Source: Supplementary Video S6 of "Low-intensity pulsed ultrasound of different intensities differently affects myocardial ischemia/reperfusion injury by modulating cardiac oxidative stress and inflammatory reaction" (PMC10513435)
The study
The authors expose rat hearts and cultured human pluripotent stem cell-derived cardiomyocytes (hPSC-CMs) to ischemia/reperfusion or sham conditions, then to low-intensity pulsed ultrasound (LIPUS) at 0.1, 0.5 or 2.5 W/cm² or sham irradiation, and compare injury, cell death, oxidative stress and inflammation.

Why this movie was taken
It shows the SI/R-LIPUS0.1 group, one of eight hPSC-CM groups filmed so that pulsation could be compared as a sign of viability. The cells spent 3 h in low-glucose, serum-free medium at 1-2% oxygen, then returned to regular medium and normal oxygen. LIPUS at 0.1 W/cm² (1.0 MHz, 20% duty cycle) was given for 20 min on days 1, 3 and 5. Single panel, grey transmitted-light microscopy, no fluorescent marker reported; black side borders are not image. Scale bar 100 µm. The day of filming, frame interval and playback speed are not stated, and no clock is printed.

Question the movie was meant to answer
What pulsation, if any, do the cells show after this treatment, and is it coordinated across the field?

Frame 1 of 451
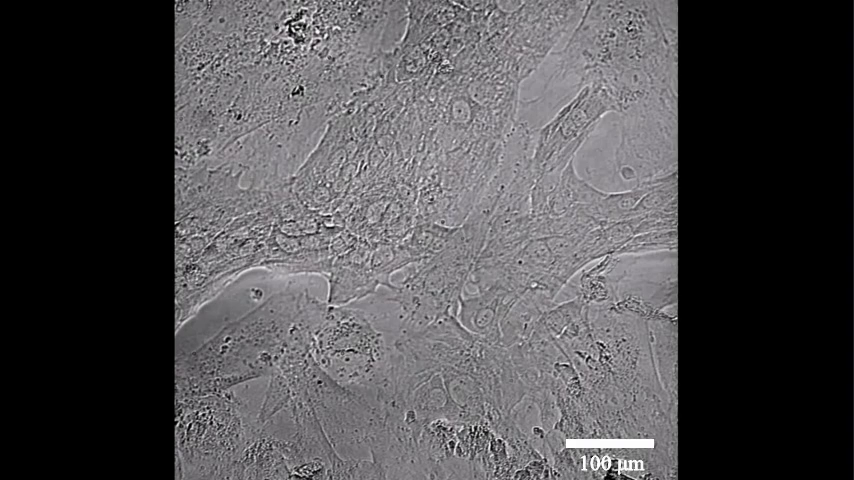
These human stem cell-derived cardiomyocytes form a contractile sheet that can pace itself. In such cells generally, spontaneous depolarization opens L-type calcium channels, the sarcoplasmic reticulum releases more calcium, and myosin pulls on actin until SERCA and the sodium-calcium exchanger clear the calcium and the cell relaxes. Gap junctions pass the depolarization on, so a well-coupled sheet beats as one. Simulated ischemia starves this cycle of ATP, and reoxygenation adds oxidative stress and calcium overload, which can kill cells or break their coupling. The movie asks whether cells given 0.1 W/cm² ultrasound after that insult still beat, and whether they beat together.

At this moment the layer is attached but uneven. A dense, granular band of closely packed cells crosses the middle of the field, many with rounded nuclei and distinct nucleoli, offering a continuous path along which excitation could spread. Smooth, apparently cell-free gaps interrupt it, and their concave, arched borders suggest that the strands around them are under tension. Flatter, thinly spread cells below may be non-myocytes, though no marker confirms this. Dark granular clumps are probably debris or damaged cells, but without a control they cannot be blamed on ischemia. One still frame cannot show beating; displacement that repeats and reverses would.

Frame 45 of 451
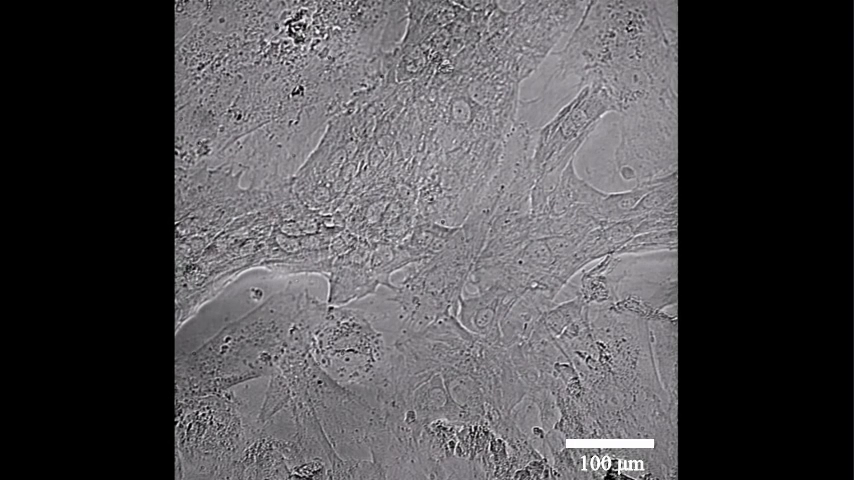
The cardiomyocyte sheet already beats in this stretch, twice. In the arm of the dense band above the lower arched gap, the outer granular clump slides about 4 µm toward the middle of the band from frame 10 and again from frame 28, reaching full shortening by 12 and 30, and is back in place by 16 and 33. Debris inside the gap does not move, so this is contraction and not stage drift. Each reversal is what calcium-triggered myosin pulling followed by calcium clearance would produce, and it argues that these cells are alive, excitable and able to relax.

The two onsets are 18 frames apart, but one interval cannot establish a rhythm. The upper part of the band, the cells between it and the far-side gaps, the elongated cells beside the upper far-side gap and a cluster of cells in the lower middle of the field all start in the same frames. Flat cells beside and below the arched gap stay still. Shared timing over hundreds of micrometres is most simply explained by gap-junction coupling, though stretched neighbours could be pulled along. From about 33 to 45 the sheet rests, with no rounding or detachment.

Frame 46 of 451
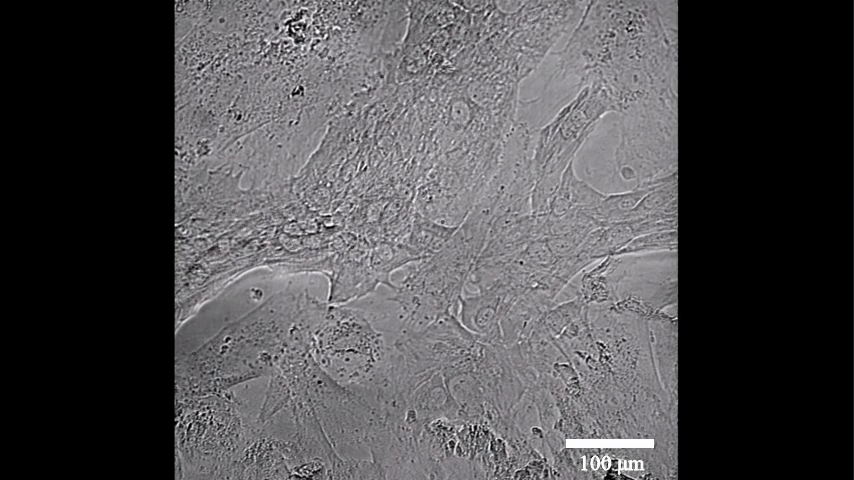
The cardiomyocytes twitch for the third time, 18 frames after the last onset, so the beat keeps its spacing. In the arm bordering the lower arched gap, the outer granular clump slides about 3 µm toward the middle of the band. The cluster of rounded cells narrows because its outer end moves nearly 3 µm while its inner end shifts less than 0.5 µm. Debris inside the gap holds still, so this is local shortening. Nuclei and granules elsewhere in the dense band move 1-2 µm in the same step, and some change sharpness, as would happen if the cells also thickened.

The speed, rest to near-full shortening between successive frames, fits calcium-triggered myosin pulling and not slow migration. The cells in the lower middle of the field, including one with a clear oval nucleus, also shift by about 1 µm, whereas the flat cells below the arched gap stay put. Such wide simultaneous movement suggests electrical coupling, though pulling by neighbours could drag some cells passively, and one step cannot show where excitation began. The gap's arched border moves only about 1-2 µm, perhaps because adhesion restrains it.

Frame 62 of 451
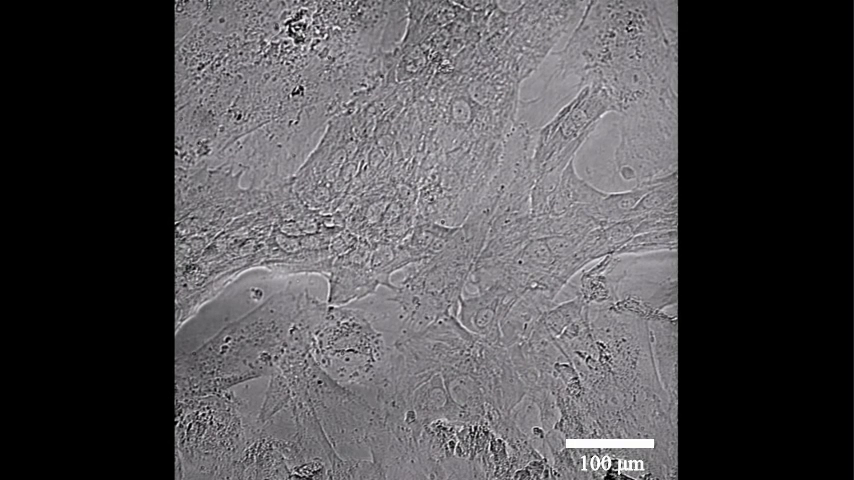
The cardiomyocytes relax and then rest. In the arm above the lower arched gap, the granular clump and neighbouring nuclei slide back outward, within about 0.4 µm of their resting place by frame 48, and the cluster of rounded cells widens again. The cells across the sheet and those in the lower middle of the field also regain their resting positions by then, while debris in the gap and the flat cells below it never moved.

Relaxation is not uniform. At 48, when the arm is nearly at rest, granules deep in the dense band lie about 1.5 µm off their resting place on the opposite side from their shortened position, and they settle only by about 52-54. The interior probably goes on shortening, or recoils late, after the cells that were pulling against it have let go. Underneath, SERCA and the sodium-calcium exchanger are probably lowering cytosolic calcium, so that myosin releases actin. That requires working ATP supply and membrane pumps, which argues for viability here, and rules out a lasting contracture. The movie repeats the picture between 48 and 51, so the lag cannot be timed exactly.

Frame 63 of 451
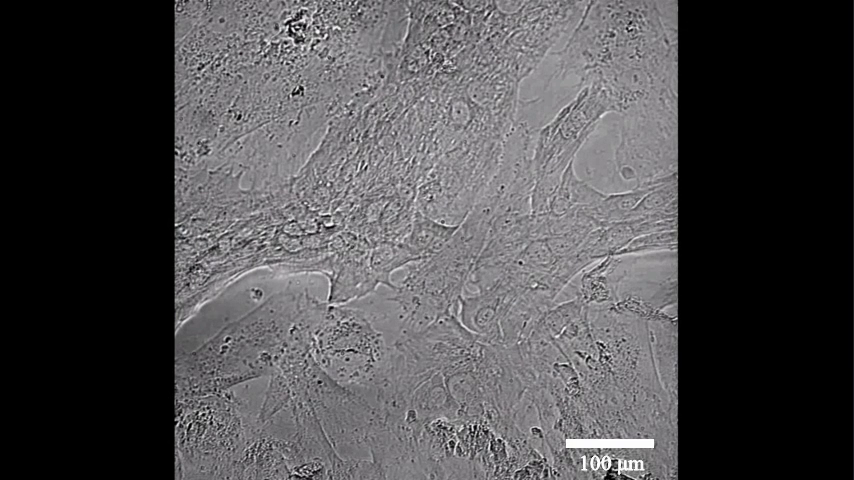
The cardiomyocytes fire again, their fourth beat. In the arm above the lower arched gap, the granular clump slides about 4 µm toward the middle of the band and the rounded-cell cluster narrows, matching the earlier twitches. The upper free edge of the band draws in by 1-1.5 µm, and nuclei in its upper part shift and lose sharpness as the cells move or thicken. Debris in the gap and the flat cells below it stay put.

The same cells pulling in the same direction suggests a stable contractile pattern, probably driven by another action potential and calcium release after recovery. The elongated cells beside the upper far-side gap move by about 1 µm in the same step, and so do cells in the lower middle of the field. That fits conduction through gap junctions, though passive pulling remains possible.

Onsets at 10, 28, 46 and 63 are 17-18 frames apart, so the cells keep a regular rhythm, most simply set by one dominant pacemaker.

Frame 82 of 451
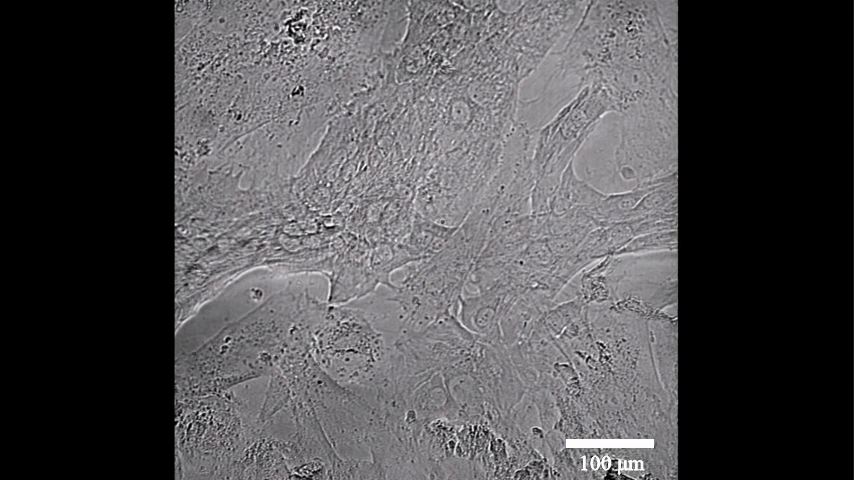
The cardiomyocytes finish their fourth beat, rest, and begin a fifth. In the arm above the lower arched gap, the granular clump is still about 1.5 µm short of its resting place at 67 and is home by 70, consistent with calcium being cleared and myosin releasing actin. Granules deep in the dense band swing to the far side of their resting place at 67-69 and settle after the arm, so the interior again relaxes late.

At 82 the outer arm is caught mid-shortening: its clump has covered about 1.6 µm of a 4 µm stroke, and its granules and fibres smear. The lower part of the band's upper free edge has already drawn in fully, and a large nucleus well across the sheet is also near its fully displaced position, while the elongated cells beside the upper far-side gap have moved less than half-way. Shortening therefore probably reaches the outer arm and those elongated cells later than the middle of the sheet, though differing load or adhesion could also slow them.

The fifth onset falls 19 frames after the fourth. Such spacing suggests a pacemaker depolarizing at a steady rate.

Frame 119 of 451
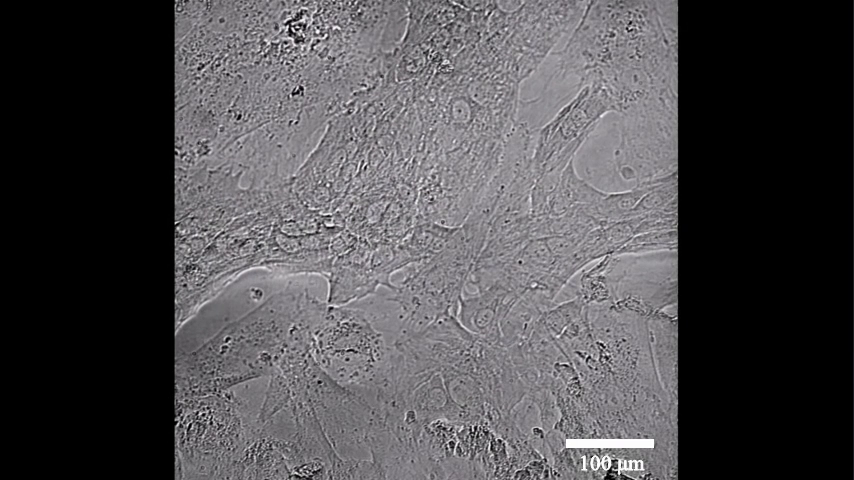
The cardiomyocytes complete their fifth beat, fire a sixth, and are relaxed again at the end of this stretch. The arm above the lower arched gap is fully shortened at 84 and back at rest by 88. It begins to move again at 102, reaches its full 4 µm stroke at 103 and is home by 108. Repeated recovery argues against calcium-overload contracture and suggests these cells still have enough ATP to clear calcium and detach myosin from actin.

The dense band, the cells well across the sheet, the elongated cells beside the upper far-side gap and the cells in the lower middle of the field all take part within the same frame or the next. Repeated wide recruitment like this fits gap-junction coupling better than chance, though passive pulling could contribute.

The sixth onset comes 20 frames after the fifth, against 17-19 before. The movie repeats some pictures for two to four frames, so a difference this small cannot be read as a change in pacemaker rate.

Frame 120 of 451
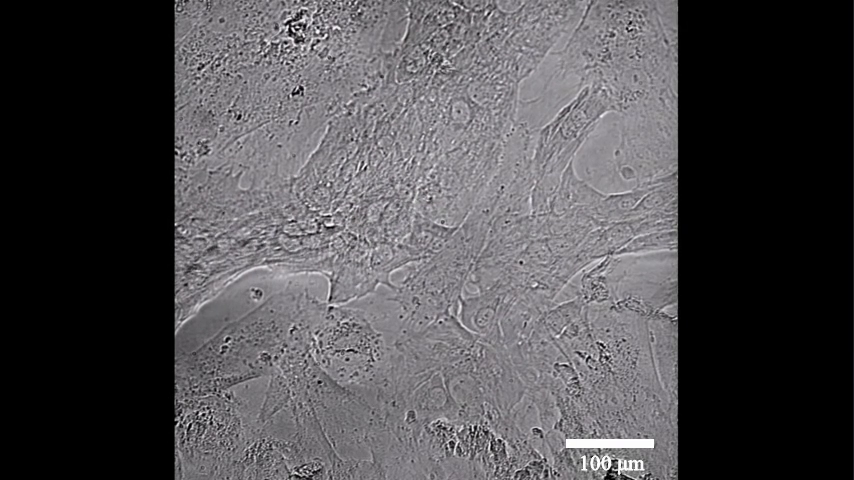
The cardiomyocytes fire their seventh beat, caught in mid-shortening. The granules and nuclei of the arm above the lower arched gap smear into streaks along its length, and the ringed outline of a rounded cell where the arm joins the band breaks up, while gap debris and the flat cells below it stay sharp. The outer clump has covered only about 1.2 µm of its usual 4 µm, so calcium release has begun to engage myosin but the stroke is not finished.

Elsewhere the stroke is further along. The lower part of the band's upper free edge has drawn in by about 1 µm, close to its full movement. A large nucleus well across the sheet is almost fully displaced, and cells in the lower middle of the field are about four-fifths of the way. The elongated cells beside the upper far-side gap have only started. The same order was seen at 82, so excitation or force probably builds first near the middle of the sheet and last at these outlying strands. Passive pulling and local stiffness could also shape it.

This onset comes 18 frames after the sixth, so the steady pace continues.

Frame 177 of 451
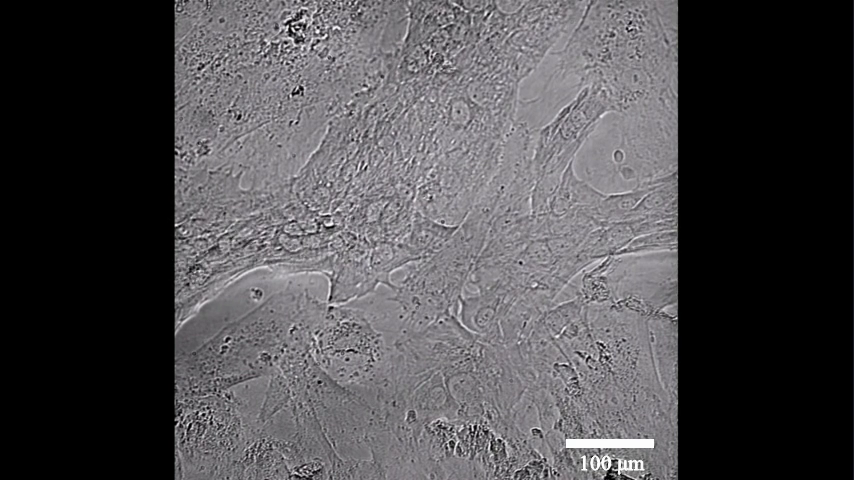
The cardiomyocytes relax and fire three more beats at an even pace. By frame 129 the arm above the lower arched gap has recovered from the beat at 120. It shortens again from 138, 157 and 175, each time carrying its granular clump 3-4 µm toward the middle of the band, and rests between, at 149 and 167. At 158 the clump is about half-way through its stroke, and 177 catches full shortening, with the ringed cell at the junction broken up.

These onsets are 18-19 frames apart, matching the earlier beats. A stable pacemaker probably sets this rate, with calcium cycling recovering fully between beats. The dense band, the cells across the sheet, the elongated cells beside the upper far-side gap and the cells in the lower middle of the field move in every one of them.

An oval body inside the upper far-side gap gains contrast gradually between 119 and 177, through rest and shortening alike. It is probably a settling particle or a slowly swelling bleb, and it says nothing about the beat.

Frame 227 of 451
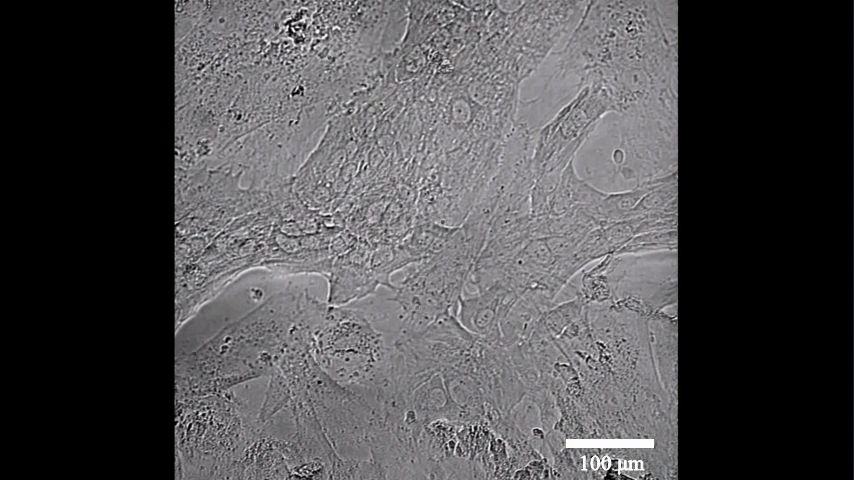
The cardiomyocytes relax from the beat caught at 177, fire twice more, and are at rest by the end of this stretch. By 181 the arm above the lower arched gap is back in place. A slight shift at 193-194 leads into full shortening at 195, which is over by 198. Another beat appears at 213.

That beat is first seen already relaxing. The arm's clump is only about 1.2 µm from rest, while granules deep in the dense band lie 2-2.5 µm off and the elongated cells beside the upper far-side gap are still almost fully displaced. By 219 all are home. The band's interior and these elongated cells therefore let go later than the outer arm and the cells across the sheet, perhaps because they are activated later, are thicker, or are stretched by neighbours that have already released.

The onsets follow their predecessors by 20 and 18 frames, so the rhythm holds. Every beat ends in full recovery over the whole moving area, which argues for working calcium clearance and against contracture.

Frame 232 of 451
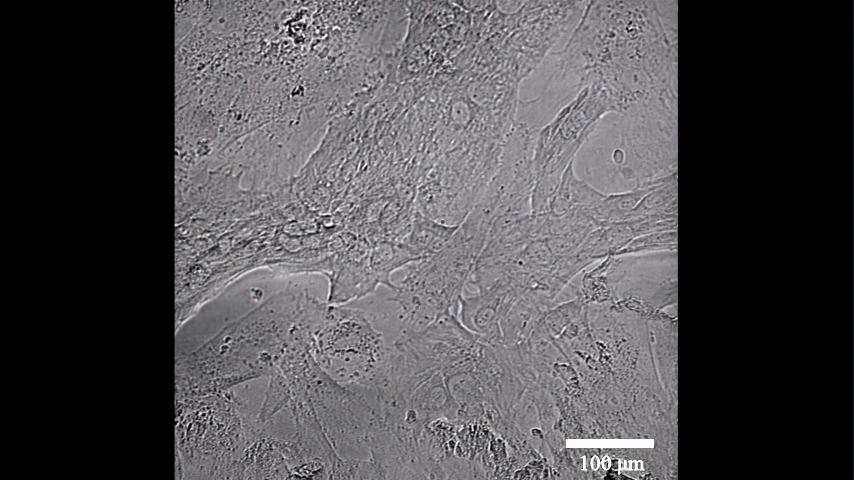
The cardiomyocytes fire again, their thirteenth beat, and are fully shortened as this stretch closes. At 228 the arm above the lower arched gap blurs with its granular clump about 1.5 µm from rest; by 232 the clump is distinct again and 4 µm nearer the middle of the band, while gap debris and the flat cells below it hold still. The picture at 228 repeats until 231, so the stroke looks longer than it was, and no sustained plateau can be inferred. Rapid shortening of this kind fits an abrupt calcium release.

At 228 the large nucleus well across the sheet is already fully displaced and the cells in the lower middle of the field nearly so, while the outer arm and the elongated cells beside the upper far-side gap are less than half-way. By 232 all have reached full stroke. The order matches earlier beats and suggests that shortening builds from the middle of the sheet toward its outlying strands, though local load could contribute.

This onset is 15 frames after the previous one was first seen, but that beat was caught late, so the interval is probably underestimated.

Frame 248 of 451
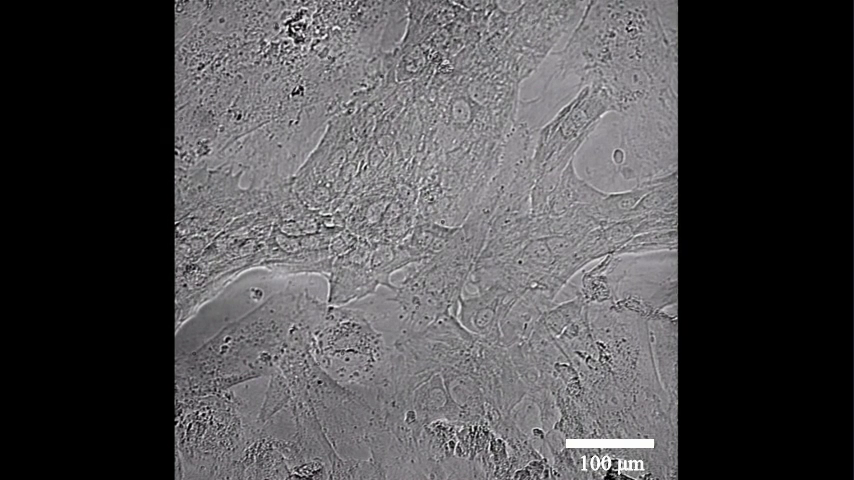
The cardiomyocytes relax from the beat that began at 228 and then hold a full rest. In the arm above the lower arched gap, the granular clump is half-way home at 234, within about 0.6 µm of rest at 235 and settled by 237-240. The return occupies a few frames, somewhat longer than the upstroke usually takes. That asymmetry is expected when calcium release is abrupt but clearance by SERCA and the sodium-calcium exchanger, followed by cross-bridge detachment, is slower. Nuclei near the top of the band, cells across the sheet and cells in the lower middle of the field regain their positions as well, so wide areas share the resting phase, consistent with coupling, though passive recoil could contribute.

The beats so far average about 18 frames apart, so the next was due near 246-247, yet the arm is still extended at 248. A delay of a frame or two is no larger than the unevenness with which this movie renews its picture, so it does not show a late or failed discharge.

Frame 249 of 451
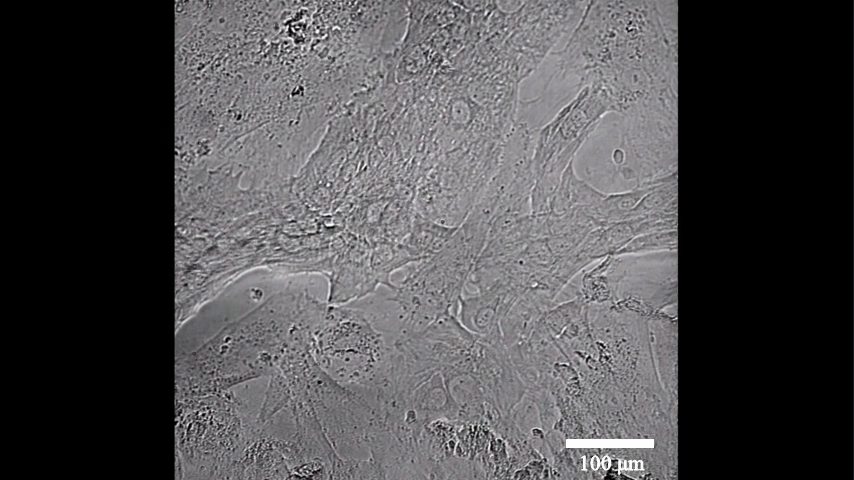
The cardiomyocytes fire again, so the expected discharge has come. The granules and nuclei of the arm above the lower arched gap smear along its length, and the ringed cell where the arm joins the band loses its outline, while gap debris and the flat cells below it stay sharp. The outer clump has moved about 1 µm of its 4 µm stroke, so this is early shortening. As before, calcium-triggered shortening explains it better than a focus change.

Other parts are further along: the lower end of the band's upper free edge has drawn in by about 1 µm, the large nucleus well across the sheet is nearly at full displacement, and the cells in the lower middle of the field are about two-thirds of the way. The elongated cells beside the upper far-side gap have moved only about 0.3 µm. This is the order seen at earlier onsets, with the outlying strands last. Gap-junction spread would produce it, although passive pulling could contribute.

This onset comes 21 frames after the last, which itself came after an apparent 15. Together they span two ordinary cycles, so uneven picture timing explains both better than a wandering pacemaker.

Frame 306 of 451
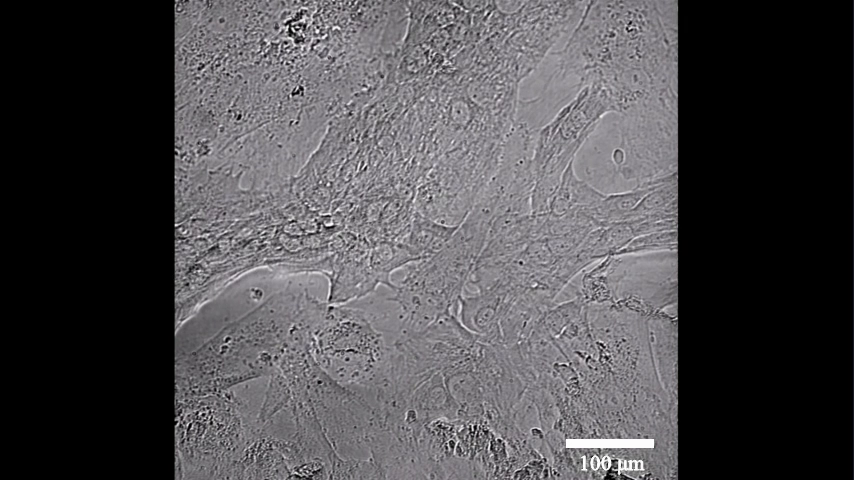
The cardiomyocytes recover from the beat at 249 and fire three more, and they are still shortened as this stretch closes. After full shortening at 250 the arm above the lower arched gap is home by 255. It shortens again at 268 and is at rest by 273, then at 286, and then at 303. At 306 its granular clump still lies about 3.4 µm nearer the middle of the band and the ringed junction cell is poorly outlined, so myosin has not yet let go.

These onsets are 17-19 frames apart, so the pacemaker continues without a pause. At 288 the arm is nearly back while granules deep in the dense band are still about 1.5 µm off on the other side of their resting place, settling by 292-294. The same late release of the interior was seen after earlier beats, which makes a real difference in relaxation more likely than a chance change of focus.

The cells across the sheet, the elongated cells beside the upper far-side gap and those in the lower middle of the field move with each beat. The flat cells below the arched gap hold their positions, with no sign of detachment.

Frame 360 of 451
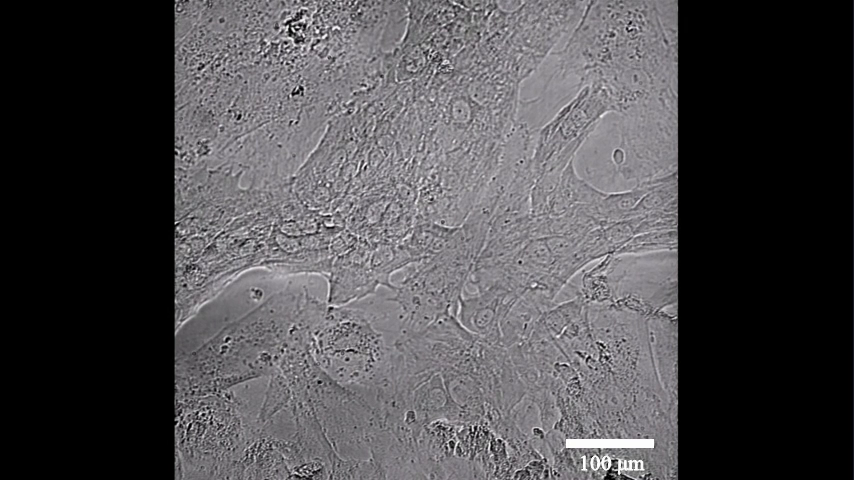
The cardiomyocytes relax from the beat at 303, fire twice more and are fully relaxed as this stretch closes. In the arm above the lower arched gap, the granular clump is within about 1 µm of rest at 309 and home by 312. The ringed junction cell is visible at 315, breaks up at 324, re-forms by 333, breaks up again at 342 amid streaked fibres, and is distinct from 348 to 360. Onsets at 324 and 342 follow 303 by 21 and 18 frames, which fits a pacemaker holding its earlier rate, with calcium cleared between beats.

The dense band, its top, the cells farther across the sheet, the elongated cells beside the upper far-side gap and the cells in the lower middle of the field all shorten and recover in both beats. That supports a shared, probably coupled cycle, although passive pulling remains possible. The flat cells below the arched gap stay still throughout. With 18 frames gone since the last onset, another discharge should be imminent.

